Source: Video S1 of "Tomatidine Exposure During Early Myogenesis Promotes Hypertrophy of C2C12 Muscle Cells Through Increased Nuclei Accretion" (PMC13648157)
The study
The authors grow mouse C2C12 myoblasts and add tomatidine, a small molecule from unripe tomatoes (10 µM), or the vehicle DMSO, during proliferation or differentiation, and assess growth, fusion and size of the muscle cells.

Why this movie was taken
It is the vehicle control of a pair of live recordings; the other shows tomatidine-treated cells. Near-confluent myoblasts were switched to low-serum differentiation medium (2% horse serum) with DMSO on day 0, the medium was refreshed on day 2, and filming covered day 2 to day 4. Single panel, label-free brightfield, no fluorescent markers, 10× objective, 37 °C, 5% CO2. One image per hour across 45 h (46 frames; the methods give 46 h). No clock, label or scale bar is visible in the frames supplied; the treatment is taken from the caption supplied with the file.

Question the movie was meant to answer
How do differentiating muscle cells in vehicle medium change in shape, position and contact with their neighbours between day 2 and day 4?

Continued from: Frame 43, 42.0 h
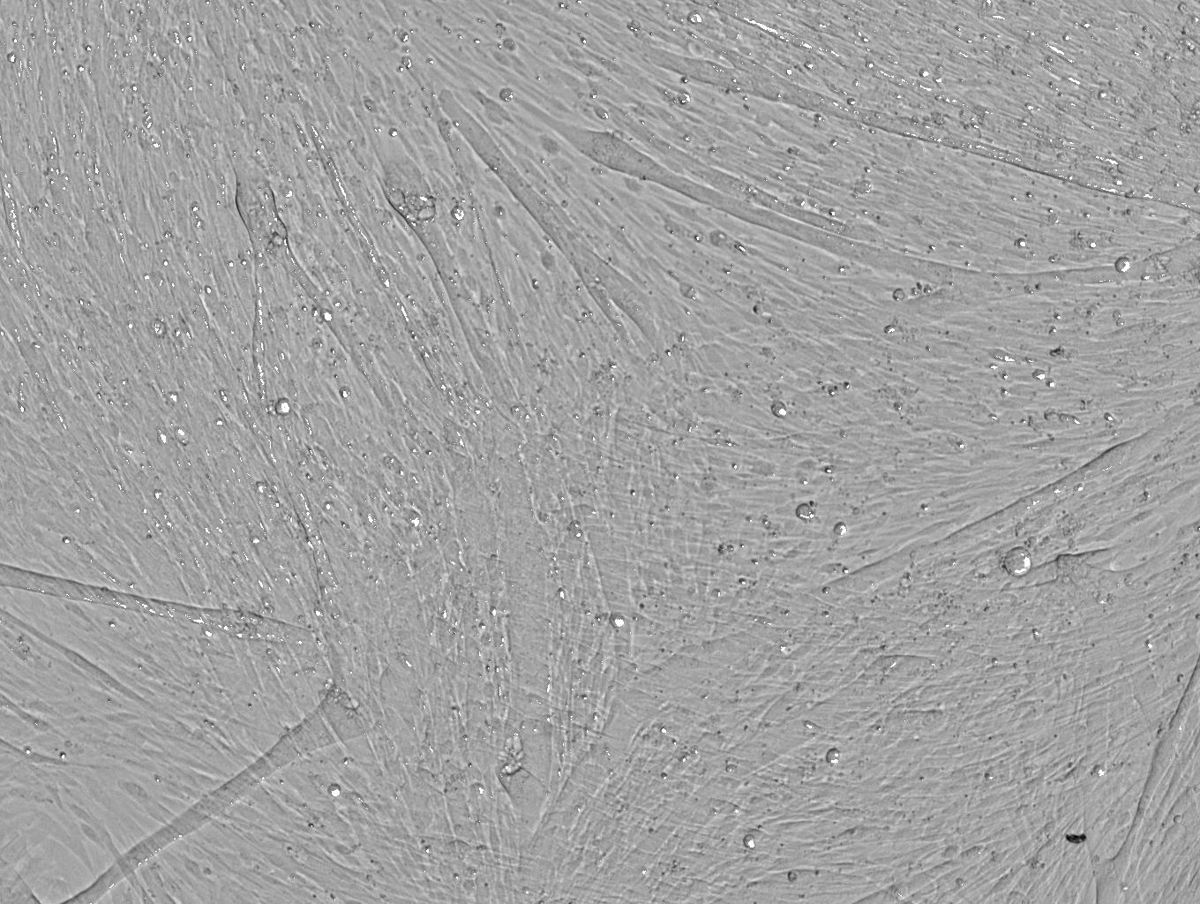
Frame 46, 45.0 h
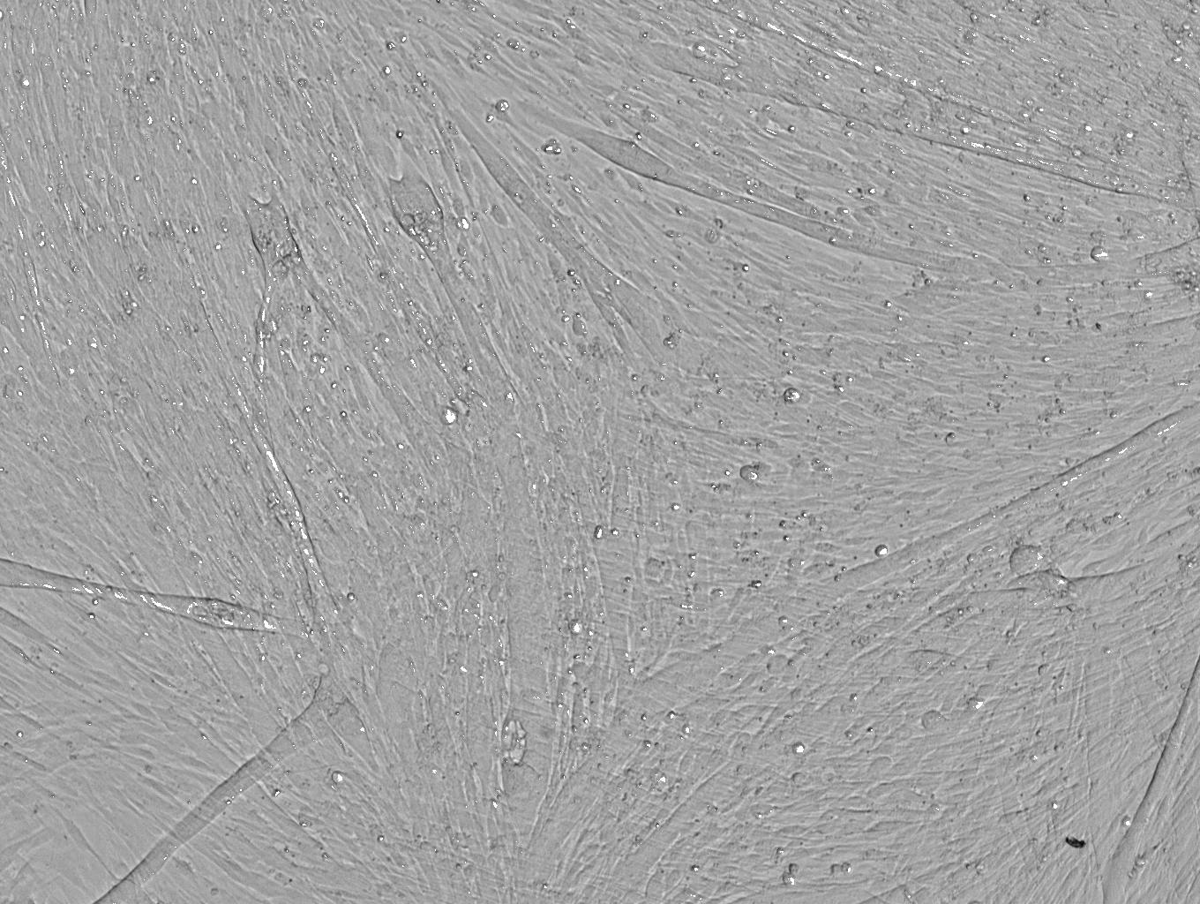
The likely end-to-end union in the upper-right domain is loosening. The curved band is continuous at 43 h, but from 44 h its outline fades near the right edge, where a separate pointed segment shows by 45 h. This weakens my case for lasting joining, although the fading lies nearer the right edge than the join seen at 31 h, and local flattening could hide a real connection.

Elsewhere, muscle cells appear to be shortening under tension. Both vesicle-filled heads in the upper-left domain now have concave rear edges drawn between two corners, as actomyosin contraction between remaining attachments would produce. A third vesicle cluster caps the shrunken body in the bottom centre. The far-left strand becomes a long, smooth, refractile band by 44 h, nearing the upper strand's inner end, which swells and tapers without visibly merging. The long strand of the lower-right domain stays straight and sharp up to the right edge. The rounded body beside it loses refractility, so respreading is possible as well as death.

By the end of filming, differentiating cells have elongated and repeatedly rearranged their contacts; broad domains remain, though their meeting point has moved, and fusion remains unproven.

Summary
Low serum lets C2C12 myoblasts leave the cell cycle, elongate, align through contact and, as known from other work, fuse into myotubes. At 0 h the sheet is mostly thin, parallel spindles, in three domains meeting near the centre. By about 4 h the upper-left domain shows long, smooth-edged strands, one of them sharpening along an outline already faintly present at 1–2 h; a corner strand in the lower-right domain follows by 7–11 h, two more consolidate beside the sparse patch by 10–15 h, and others appear in the upper-right domain by 18–21 h. All resemble early myotubes, and most follow the local cell axis. After about 24 h, remodelling of existing strands dominates. The domains' meeting point shifts between 21 and 27 h, the far-left strand breaks up by 27 h, and two upper-right bands apparently join at 30–31 h, then look partly separate from 44 h. From about 29 h the lower strand near the patch pivots, and from about 36 h vesicle clusters gather in several broad cell ends. Growth, migration and probably actomyosin tension act together, while many cells remain spindles.

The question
The movie answers it partly. Shape changes most clearly: between 0 and 15 h, scattered muscle cells become broad, smooth strands many spindles long, and at 27–45 h some taper, narrow or fragment. Position changes unevenly: most strand ends only advance and withdraw and small bodies slide along bands, but the lower strand turns by about a third of a right angle, and the domains' meeting point moves about a seventh of the field width. Contacts form and loosen; the best case, in the upper-right domain, looks continuous from about 31 to 43 h but fades near the right edge by 45 h. Without nuclear or membrane labels, fusion cannot be separated from overlap, and hourly frames miss fast events. This is one vehicle field, so it cannot show what tomatidine does.

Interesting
1. The three-domain junction resembles a trefoil (−1/2) nematic defect. A comet-like (+1/2) partner below it is lost between 21 and 27 h, when the remaining trefoil core lies farther toward the bottom centre; overlapping layers make exact positions uncertain. In primary myoblasts such pairs annihilate, and fusion is most frequent near the heads of +1/2 defects and least near −1/2 ones (PMC13594122), so the lack of a broad strand settling at the trefoil core is expected but not explained by this movie. Nuclear and membrane reporters could map fusion around both defect types in C2C12 cells.

2. The lower strand, tilted only about 8° from horizontal at 15–29 h, reaches about 41° by 45 h, turning fastest between 37 and 38 h as its broad foot leaves the field. The hour-by-hour turn is clear and favours one pivoting cell over replacement; the cause is a guess, perhaps unequal pull on its attachments. Laser cutting, blebbistatin and paxillin imaging would test it.

3. Two upper-left cells and a shrinking body at the bottom centre end with wide, vesicle-filled heads. The upper-left pair also has concave rear edges. This could mean retraction with vacuole formation, or early death. The shapes are clear, the meaning is not. Dextran uptake, LysoTracker and a caspase reporter, filmed every few minutes, would distinguish these.

